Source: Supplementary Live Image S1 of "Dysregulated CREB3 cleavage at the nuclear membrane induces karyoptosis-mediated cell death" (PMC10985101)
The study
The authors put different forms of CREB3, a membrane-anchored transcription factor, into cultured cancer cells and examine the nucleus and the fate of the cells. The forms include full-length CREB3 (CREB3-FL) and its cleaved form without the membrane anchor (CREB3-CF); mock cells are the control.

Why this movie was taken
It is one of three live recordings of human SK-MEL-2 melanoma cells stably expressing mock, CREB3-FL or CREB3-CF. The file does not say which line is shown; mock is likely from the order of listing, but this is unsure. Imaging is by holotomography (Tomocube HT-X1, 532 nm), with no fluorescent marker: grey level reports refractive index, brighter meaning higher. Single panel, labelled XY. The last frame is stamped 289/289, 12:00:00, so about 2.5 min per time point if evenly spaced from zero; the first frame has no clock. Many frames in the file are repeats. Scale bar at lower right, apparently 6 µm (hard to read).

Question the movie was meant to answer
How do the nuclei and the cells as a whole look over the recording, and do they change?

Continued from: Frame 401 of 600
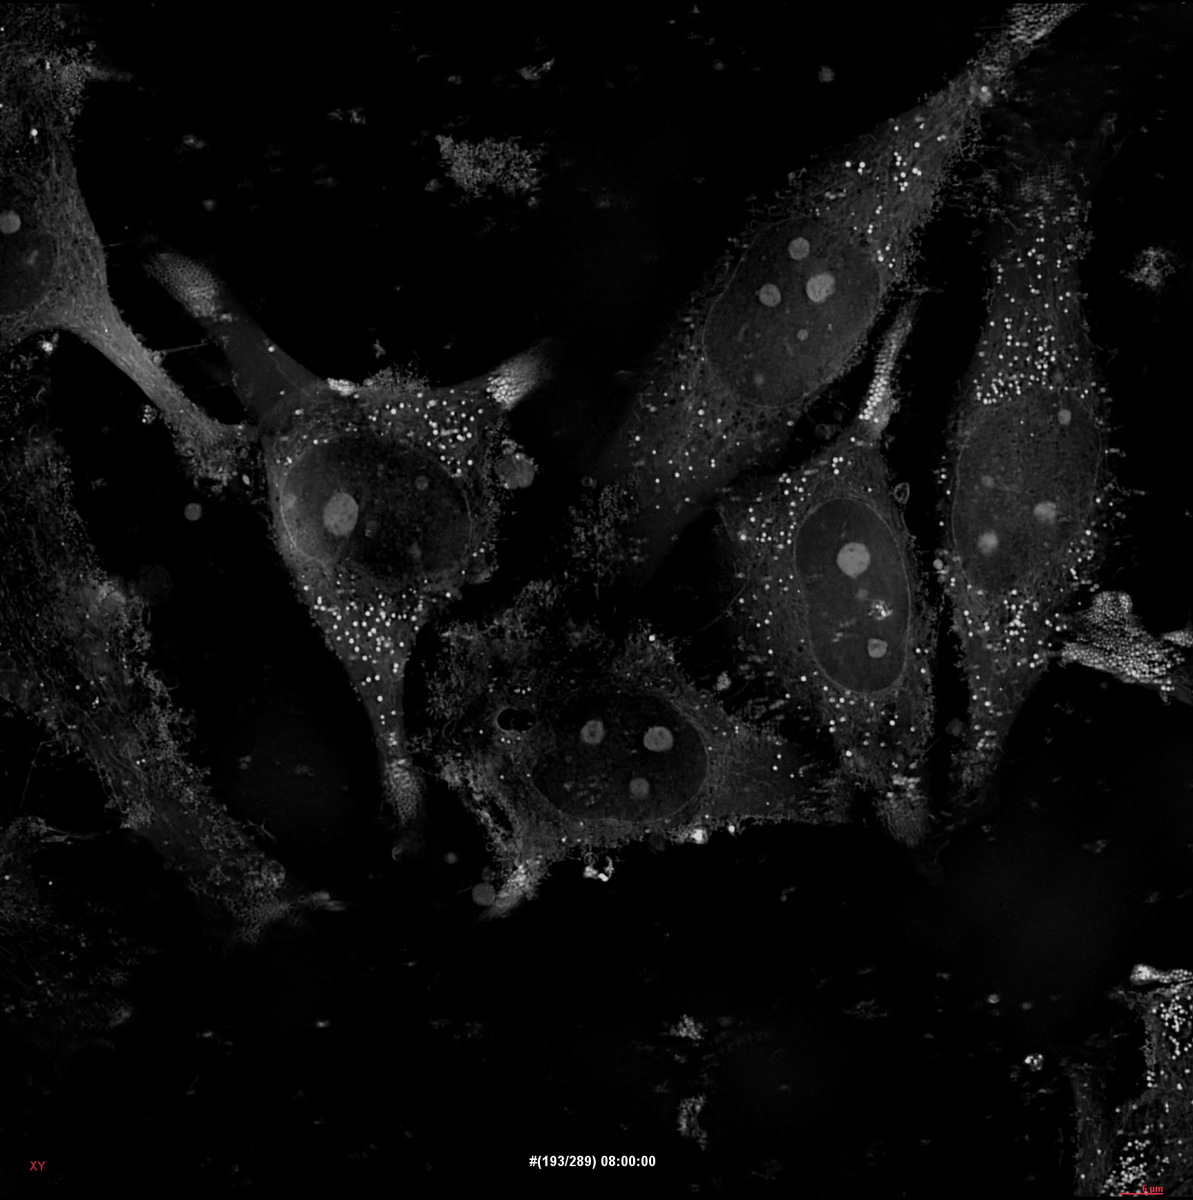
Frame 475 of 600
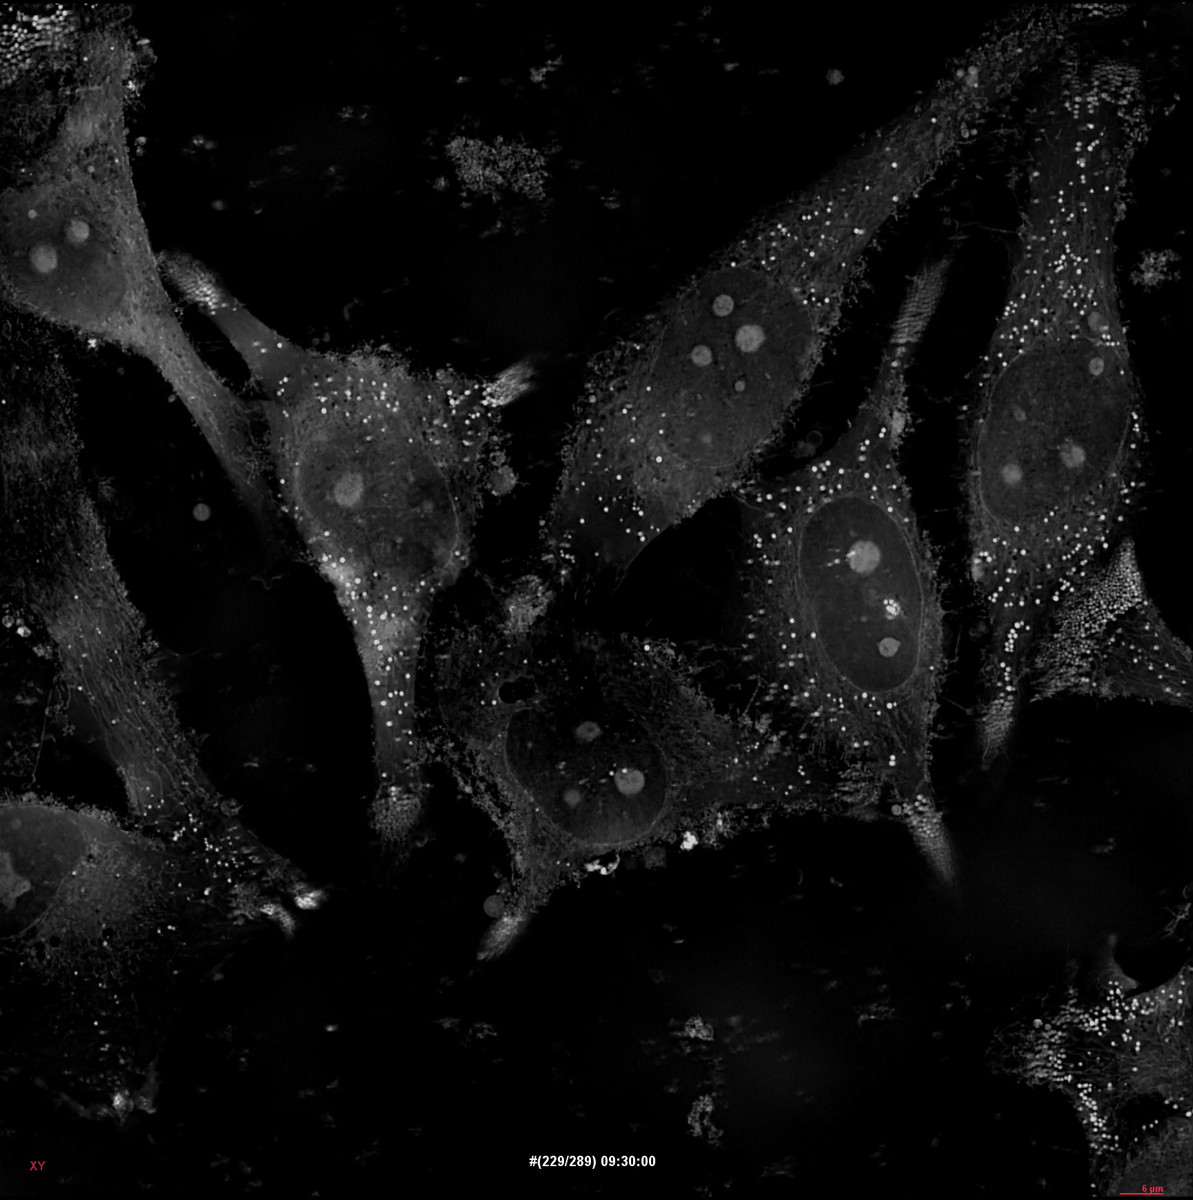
The compact cell is probably contracting and thickening, which wrinkles its nucleus. Its cytoplasm becomes denser, and lines cross the nucleus from about 08:30. They keep changing, straight, forked or branched and in new directions between time points, and are still clear at 09:27 although faint at 09:30, when small granules overlie the nucleus. The optical section probably grazes a surface that refolds within minutes. The cell that rounded up showed similar lines, but here a nucleolus and part of the envelope persist, so mitotic entry is not shown.

The upper-left cell brings its nucleus back into view while its process slides along the compact cell's flank, thins at its root at 08:45, then refills, probably as cytoplasm flows back into it.

The notched cell's nucleus turns about 40–45°, yet its vacuole barely moves, so that association is looser than I suggested. The upper-right and rightmost nuclei move in opposite directions with little rotation, each within its own elongated cell.

The left neighbour tightens into a fibrous band. Below it a cell with an irregular nucleolus crawls in from beyond the field edge behind a broad lamella that was already there, so it is a newcomer rather than a surviving daughter. I see no clear rupture.

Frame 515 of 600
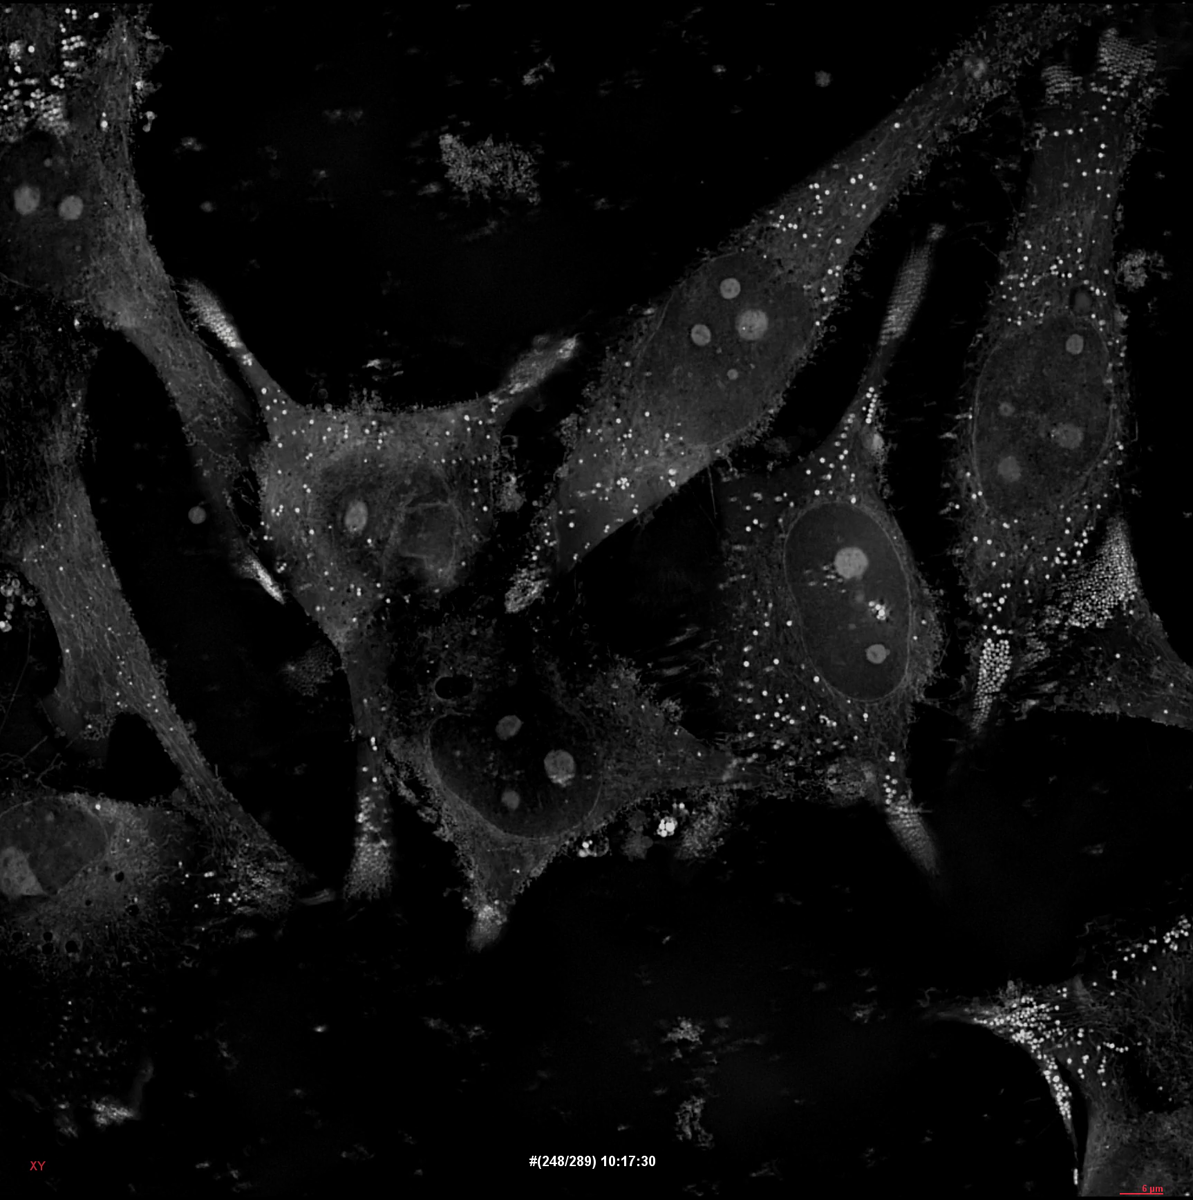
The compact cell keeps contracting, and its nuclear surface keeps refolding. A straight line crosses the nucleus at 09:37, becomes wavy by 10:02 and curls into a loop on one side by 10:17. Meanwhile its margins bow inward between lengthening corner processes and its lower tail narrows, probably under actomyosin tension. This tent shape with looping lines resembles the cell that rounded up earlier, so mitotic entry is worth considering, but the nucleolus persists and no chromosomes are visible. The envelope's continuity cannot be judged where it is folded.

The upper-left cell pushes its process along that cell's flank, ending in a fringed foot that becomes a dense spike by 10:10, while its nucleus retreats and turns about 50°. The notched cell's nucleus moves about a third of its length toward the compact cell, and its vacuole now travels with it. The left neighbour's lower end narrows as a gap opens beside it, consistent with tail retraction. Other visible nuclei stay enclosed.

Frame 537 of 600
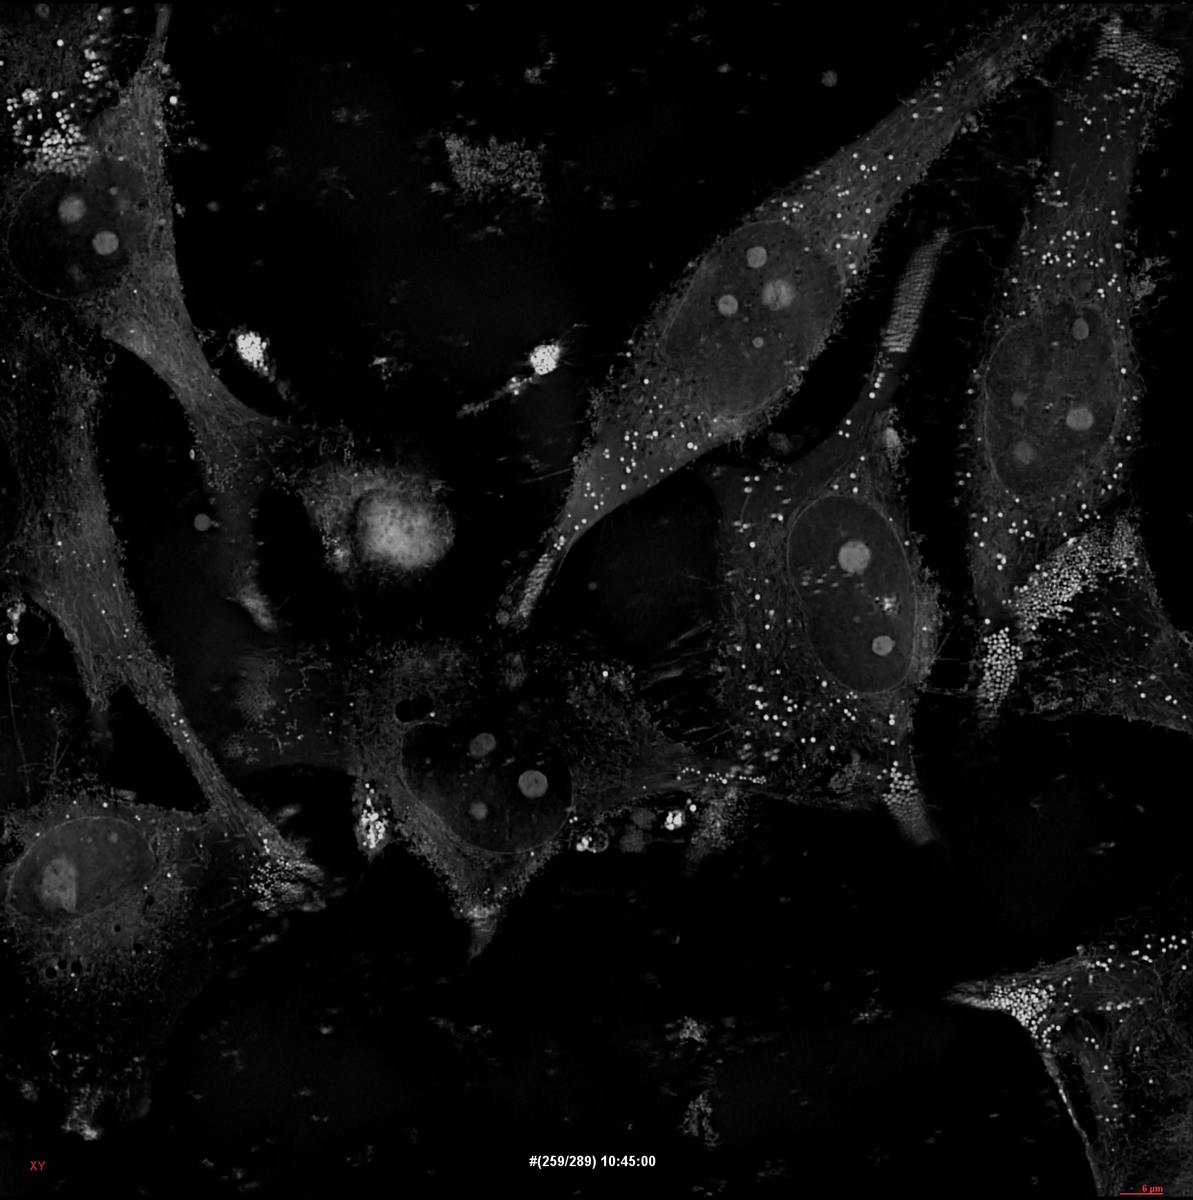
The compact cell rounds up abruptly, so mitotic entry is now more plausible. It keeps a nucleolus and forked surface lines until about 10:25, then becomes denser and loses visible nuclear detail by 10:35. By 10:40 it is a compact ball. Cortical actomyosin and osmotic swelling probably drive this as adhesions release: its three corner processes thin at their roots, and their tips gather into dense, granular bulbs that look isolated by 10:45.

Folding lines before rounding also occurred in the first cell, which supports a shared sequence. However, I see no chromosomes, and detachment before death is not excluded. The ball's smaller outline at 10:45 probably means it has risen, leaving less of it in this section, so its envelope cannot be judged.

The upper-left cell separates its foot from the ball, leaving brief fine tethers, and brings its nucleus back into view. The notched cell's nucleus and vacuole shift together slightly toward the vacated tail. Other visible interphase envelopes remain continuous, including that of the newcomer with the irregular nucleolus.

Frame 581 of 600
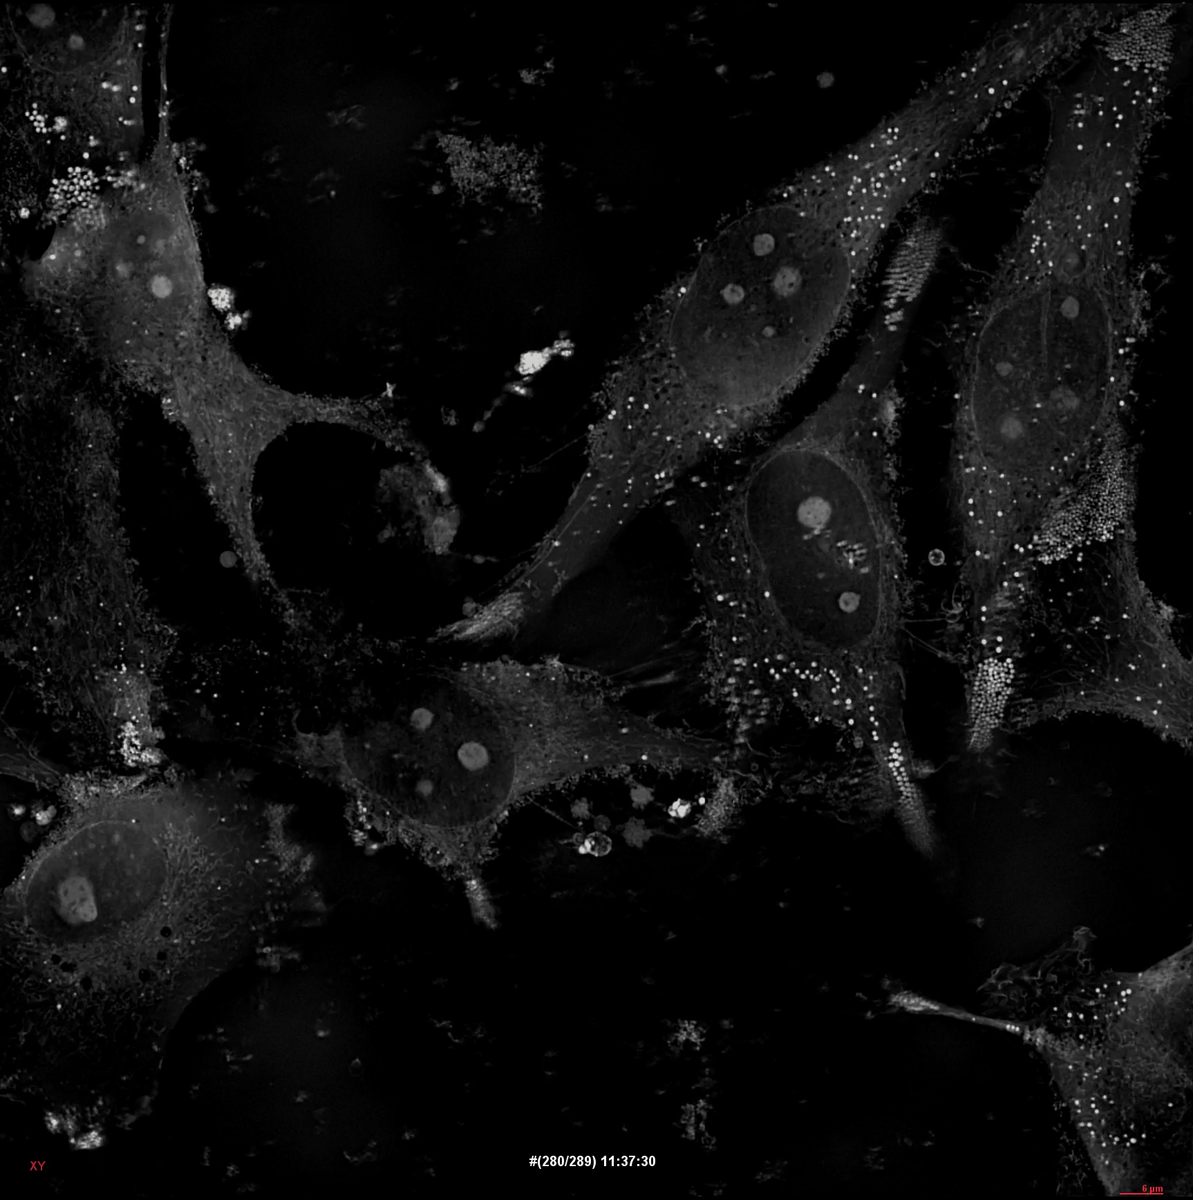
The compact cell stays a dense, round ball for at least 50 minutes, then largely leaves this section within a few minutes. It is intact at 11:32; at 11:35 it extends toward one side, where a pale patch and a small bleb appear; by 11:37 only that ragged patch remains. Sustained rounding without blebbing fits mitosis better than early apoptosis, and the sudden change recalls the first cell's elongation and separation, so division, with the daughters mostly above the section, is a good explanation. Detachment or lysis could also cause the loss, and I see no chromosomes, furrow or daughter nuclei, so its fate stays open. Its cast-off lower bulb disperses by about 11:10.

The upper-left cell advances its nucleus about half a length and splits its front into two arms that curve around the ball, probably protruding along free substrate. One arm reaches the patch, which may partly be its own tip. Its nuclear envelope is hard to trace here.

The left neighbour's tail becomes dense and granular, then pulls in between 11:30 and 11:32, consistent with adhesion release. The notched cell moves its nucleus about a third of its length toward that neighbour. Most other interphase nuclei still look enclosed.

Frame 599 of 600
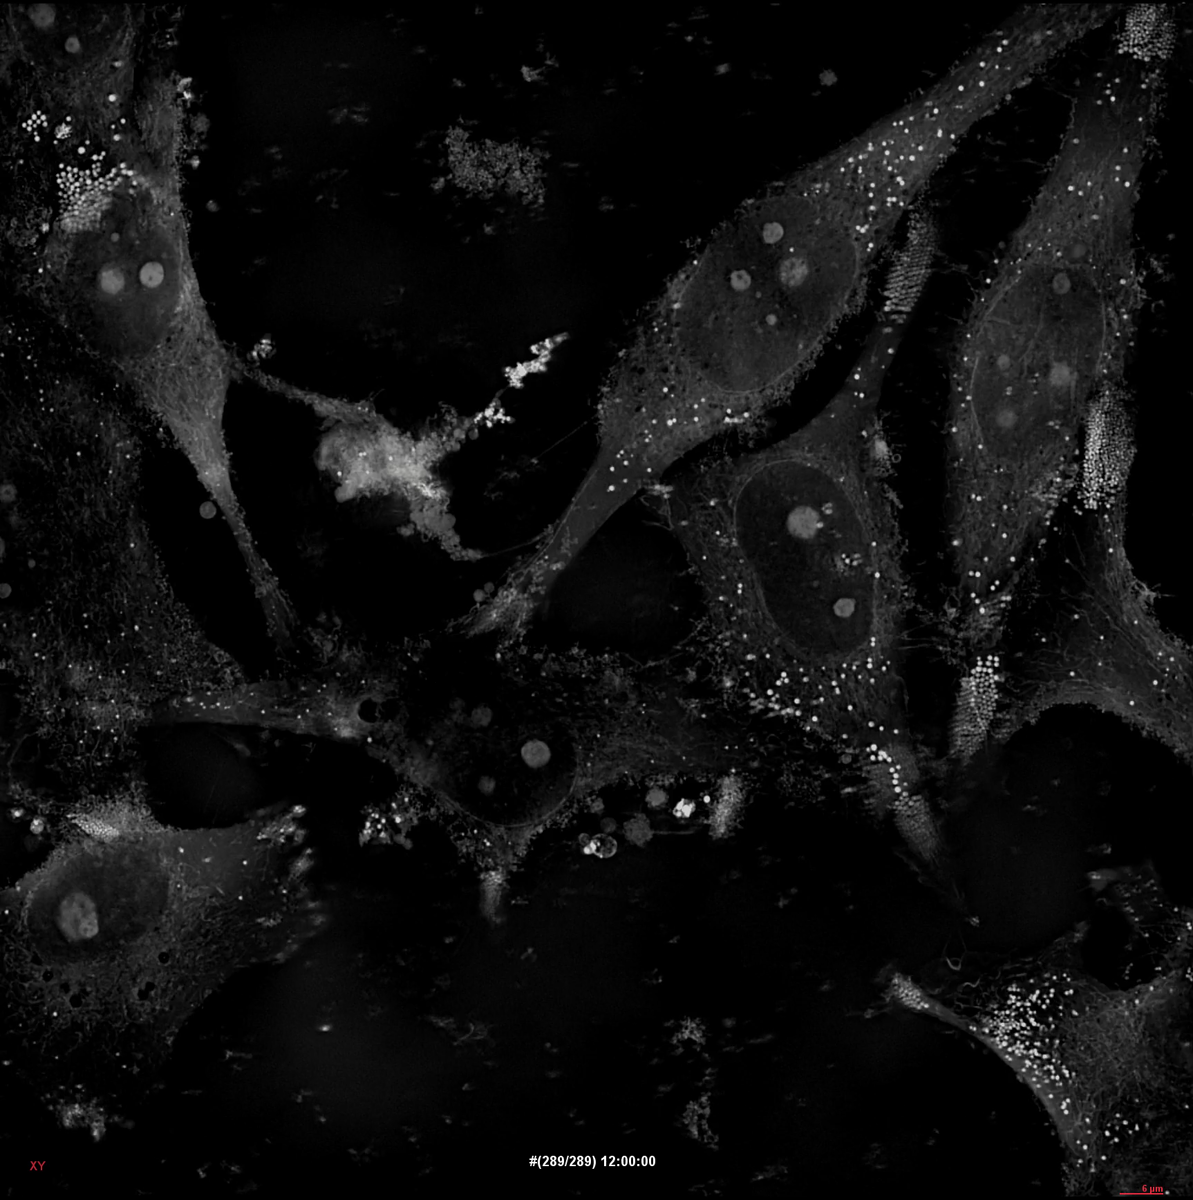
The compact cell has not lysed: dense material returns to its place, most likely as it or its daughters re-adhere after mitosis. The pale patch becomes a lobed, blebby mass by 11:47. A second mass emerges beside it by 11:55, and by 12:00 the two look merged. Processes then reach the old cast-off bulb and the upper-right cell, probably along retraction fibres left from rounding. Two masses suit cytokinesis, but I see no furrow, midbody or daughter nuclei, so one blebbing or dying cell remains possible. The arm I gave to the upper-left cell thins at that cell's side and thickens at the mass, so its ownership is uncertain.

The notched cell reverses, carrying its nucleus about a third of its length away from the left neighbour, while a band, apparently its own, stretches back. The paired vacuoles lag in that band, again showing only a loose nuclear association.

At 12 hours, most visible interphase nuclei remain well outlined with distinct nucleoli. Without knowing the cell line, I cannot attribute this to CREB3.

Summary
These SK-MEL-2 cells migrate by protruding at one end and contracting at the other, probably through actin and actomyosin, while most nuclei stay enclosed. Nuclei travel, fold and rotate with their nucleoli, as between 0:00 and 02:52, so the nuclear interior largely moves as a unit. The large flat cell draws back its long process by 03:15 and its nucleus wrinkles. Its nucleolus is last seen at 03:42 and its nuclear outline near 03:57. Rod-like chromosomes appear by 04:32 and form a loose band across the long axis, the cell elongates at 05:05, and two masses separate by 05:07: very probably a division. Both presumed daughters re-spread, and one shows what look like re-forming nucleoli by 06:00. They bleb from about 06:17, then lyse almost together between 06:45 and 06:50. The compact cell shows similar fold lines from about 08:30, rounds by 10:40, leaves the section at 11:37 and returns as a lobed mass by 12:00; its division is not proven. The other cells keep crawling and changing shape, with distinct nucleoli.

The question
The movie answers partly. Most interphase nuclei remain smooth, well outlined and nucleolated from the first frame to 12:00, including those of the rightmost, upper-right, central and notched cells (02:52, 05:15, 08:00, 12:00). Their changes are reversible: rotation, folding, creasing and notching. I saw no fragmentation or clear envelope rupture in them. The cells as a whole do change: they migrate and retract, two round up (04:40 and 10:40), and the first one's two presumed daughters die. Of the study's other two recordings, one shows similarly smooth nuclei and a division whose visible daughter re-spreads; the other shows vacuolated cells, one with two nuclei, and cells that bleb and lyse. Most cells here resemble the former, but one field per recording and unstated lines do not let me name the line or attribute the daughters' death to CREB3. One optical section without markers cannot show small ruptures.

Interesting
First, wavy or looped lines cross two nuclei before their cells round, at about 02:52–03:57 and 08:30–10:27, changing direction within minutes. Contraction may wrinkle the envelope; in other epithelial cells nuclear wrinkles follow changes in cell and nuclear shape (PMC13650492). Confidence is moderate that these are folds and low that they predict mitosis. Test by imaging lamin and histone reporters in 3D, with and without myosin inhibition.

Second, both presumed daughters lyse within about five minutes of each other, roughly 100 minutes after dividing. A shed bleb loses half its contrast at constant size at 06:47, which supports leakage. Confidence is high for lysis and low for any shared cause, such as a persisting bridge or damage inherited from mitosis. Test with propidium iodide, a caspase reporter and a midbody marker.

Third, the notched cell keeps a pair of watery vacuoles for 12 hours. They sit in its nuclear notch at 02:52 and 05:15, but are away from the nucleus at 08:00 and 12:00. They probably indent it reversibly; confidence is moderate. Test with a fluid-phase dextran pulse, LAMP1 and lamin labelling.

